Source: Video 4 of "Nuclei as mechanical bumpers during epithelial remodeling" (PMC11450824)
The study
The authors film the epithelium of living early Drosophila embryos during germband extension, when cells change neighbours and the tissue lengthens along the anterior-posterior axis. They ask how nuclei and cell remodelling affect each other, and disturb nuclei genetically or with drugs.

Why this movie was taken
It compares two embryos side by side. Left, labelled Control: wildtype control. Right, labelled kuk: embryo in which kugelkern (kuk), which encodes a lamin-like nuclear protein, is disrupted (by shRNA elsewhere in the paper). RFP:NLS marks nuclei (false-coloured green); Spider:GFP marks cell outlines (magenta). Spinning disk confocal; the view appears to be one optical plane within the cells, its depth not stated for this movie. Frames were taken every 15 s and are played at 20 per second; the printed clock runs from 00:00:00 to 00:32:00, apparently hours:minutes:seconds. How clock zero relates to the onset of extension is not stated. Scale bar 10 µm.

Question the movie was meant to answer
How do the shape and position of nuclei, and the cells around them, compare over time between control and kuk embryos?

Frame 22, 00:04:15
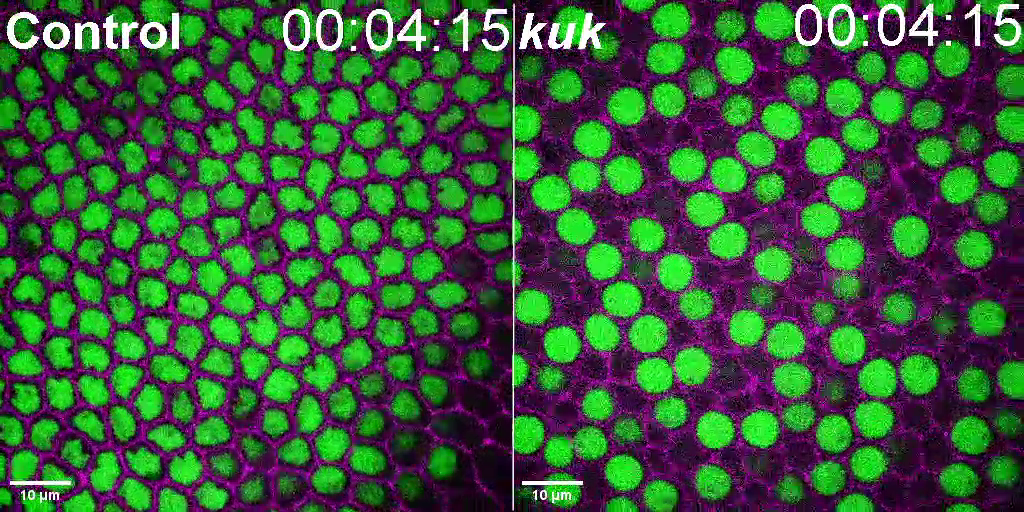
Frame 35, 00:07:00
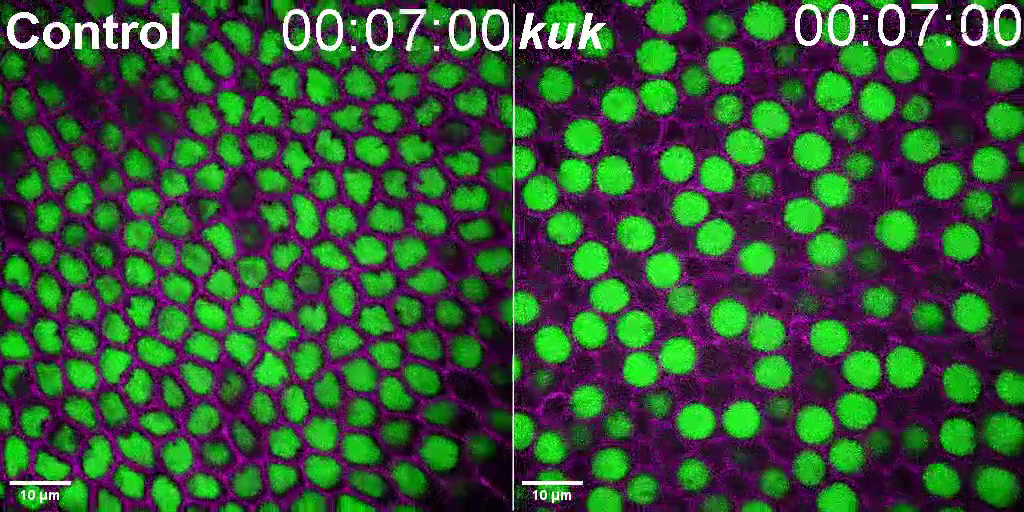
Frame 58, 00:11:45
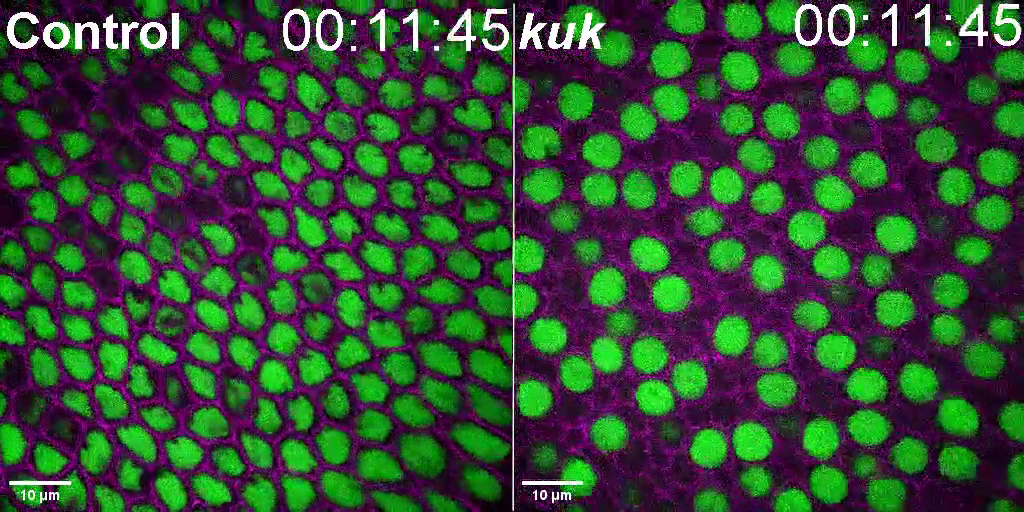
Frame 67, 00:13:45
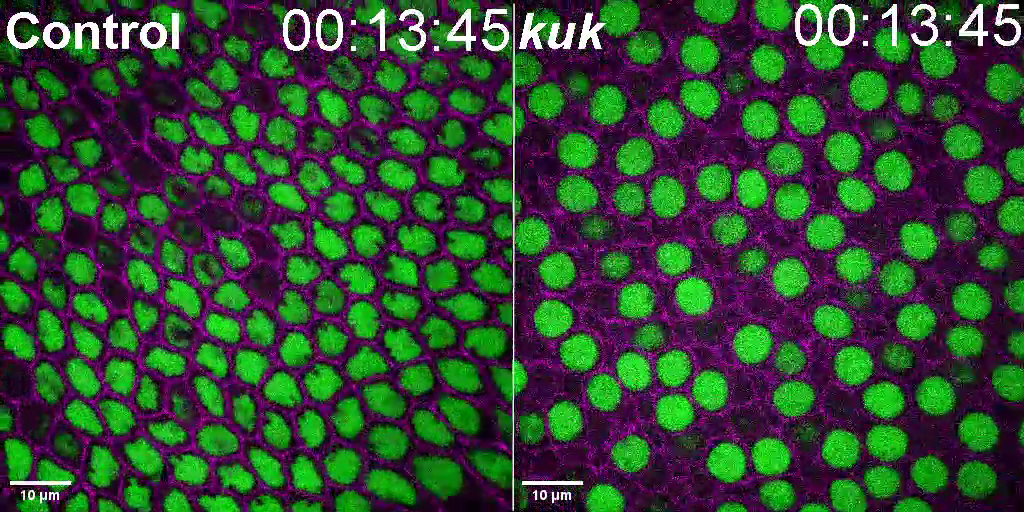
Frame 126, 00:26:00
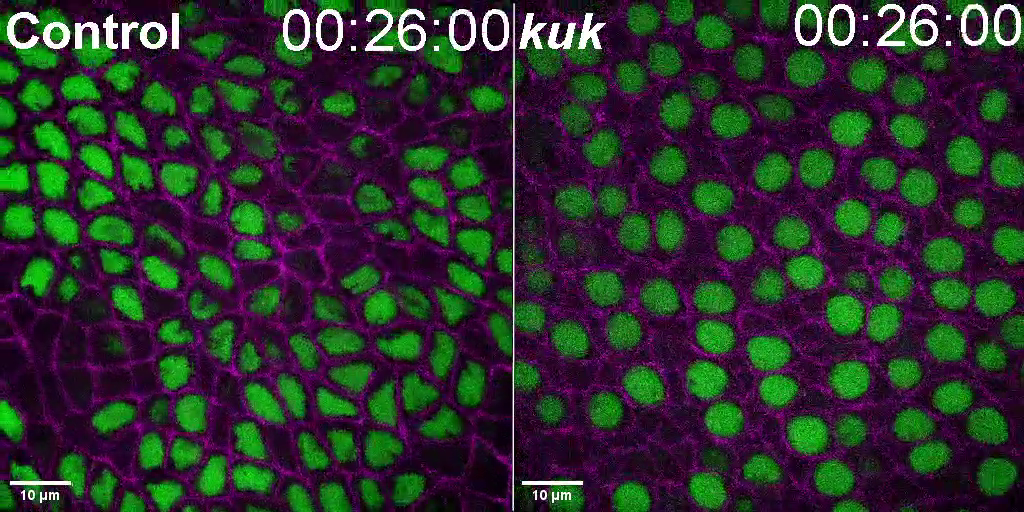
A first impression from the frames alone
Kuk nuclei shuttle individually along the cell axis, sometimes with a close neighbour moving the opposite way. Seen: neighbouring profiles change in opposite directions around 11:45-13:45, 17:45-20:00 and 30-32 min, and some nuclei fade and then return, while adjacent discs barely change. A uniform focus shift cannot produce opposite changes side by side. Inference: crowded round nuclei may trade levels as a local exclusion process, or motors may move each one and the pairings may be chance. Control nuclei in other work disperse with perinuclear microtubules, so the same machinery could act here.

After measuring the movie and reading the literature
Round nuclei drift singly; neighbour swapping not shown
In one fly embryo lacking kugelkern, single round nuclei fade in and out of the imaged plane, but opposite movement of touching neighbours was no commoner than between distant nuclei (3 of 66 pairs against 27 of 557).

Three tests this claim needs could not be run: true depth tracks, a second kuk-alone embryo, and matched tracking of the control. What follows concerns one kuk embryo in one optical plane.

The first reader saw round nuclei fading and returning singly, sometimes while a neighbour did the reverse, and suggested that crowded nuclei trade levels. I tested the two halves separately.

The single-nucleus behaviour is there. Of 91 well-followed tracks, 31 change by more than 0.4 of full brightness. The changes repeat between separately compressed loops (r = 0.94), and a common shift or tilt explains little more than chance. "Shuttle" overstates it: 47 of 91 stay put, 29 move one way and 15 reverse. A few fade-and-return cases are convincing by eye.

Neighbour exchange is not supported. Seven of 209 close pairs show clear opposite changes, which explains what the reader noticed. But beside a strong mover, an opposite response occurs in 3 of 66 pairs at contact and 27 of 557 several cells away, about 5% in both.

Some measurements go against my reading. Touching pairs correlate at -0.10 over two minutes, with an interval just below zero, though not at other lags, in any third of the movie, or beyond a wide shuffled null. In Video 9, after colchicine, contact shows nothing, yet pairs at 1.3-1.7 diameters are negative at all three lags (-0.12 to -0.17). The two movies disagree on the range, and bins were not corrected for multiple testing. Injected exchange in 42 nuclei gave -0.28, so widespread exchange would show; sparse exchange could hide.

The claim that a focus shift cannot produce opposite changes side by side is wrong in principle, because nuclei above and below the plane respond oppositely. The small shared component argues against focus without excluding it. Direction along the cell axis and cause are untested.

The paper already covers the confirmed part. It reports and plots enhanced dispersion in kuk, Fig. 5A pictures adjacent kuk nuclei appearing and fading, and tug-of-war is described for kuk plus colchicine. Later work from the laboratory ties dispersion to perinuclear microtubules. In zebrafish retina, 3D tracks found no correlation between neighbours' speeds.

Individual drift with mostly chance pairings is my best account (about 65%); sparse contact exclusion remains possible (about 22%). Interest is low without z-stack tracks.

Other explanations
(1) Sparse exclusion between a few nuclei: about 22%. For: -0.10 at contact in kuk; in V9, -0.12 to -0.17 at 1.3-1.7 diameters; 7 of 209 opposite pairs; nuclei overlap in top view in Fig. 3A. Against: 3 of 66 at contact is no more than 27 of 557 at distance; unstable across lags and thirds; V9 shows nothing at contact, kuk nothing at 1.3-1.7, so the two movies disagree on the range, and V9 is also negative at 2.5-3.5 (-0.06 to -0.08). Discs closer than one diameter must lie at different depths, which may itself bias the sign.
(2) Uniform focus shift or tilt: about 5%. The first reader's argument is wrong in principle, since nuclei above and below the plane respond oppositely. The small offset/tilt component argues against it but would miss a shared motion with mixed signs.
(3) Bleaching, saturation, codec or held frames: about 3%. Frame-difference spikes coincide in the two separate embryos (frames 23-24 and 46), which points to compression, yet the traces repeat across loops.
(4) Surface curvature carrying cells through the plane: about 5%, likely at the upper left late in the movie.
(5) Motor or microtubule transport of each nucleus: a mechanism compatible with the best explanation, not a competitor; not testable here.

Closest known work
Nearest: PMC11450824 (opened; source). Same kuk tissue, dispersion reported and plotted, tug-of-war asserted in kuk MT-. Left as new: only a neighbour-change correlation in kuk, which is inconclusive to null.
PMC7538155 (opened, passages): zebrafish retina nuclei tracked in 3D; neighbours' speeds uncorrelated, also by direction and delay. Same question and answer; different, dividing tissue.
PMC12697561 (opened, passages): same laboratory and germband; perinuclear non-centrosomal microtubules direct nuclear dispersion. No match for kuk or kugelkern.
PMC8356022 (abstract only): mouse photoreceptor nuclei move apically by dynein and drift back, likely displaced by neighbours.
PMC2791877 (abstract only): stochastic nuclear movement in zebrafish retina.

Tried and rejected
Disc radius as depth: dropped, dim discs have poor edges. First, stricter tracker: 2 fade-and-return or reverse cases among tracked nuclei, and under-40 px correlations of -0.13, -0.13 and +0.01 at lags 4, 8, 16 frames after tilt removal; replaced by a more sensitive one. Closest bin (0.4-0.95 diameter): -0.13, -0.12, then +0.55 at lag 16 from 11 pairs in kuk; in V9 -0.17 at lag 8 from 6 pairs with CI below 0; too few to use. Static depth alternation: no consistent pattern. Splitting by thirds, mover-triggered response, track shuffle and injected exchange were run. Control panel nuclei were not tracked: notched and tightly packed, they do not suit a disc detector. Many bins and lags were examined without correction for multiple testing.

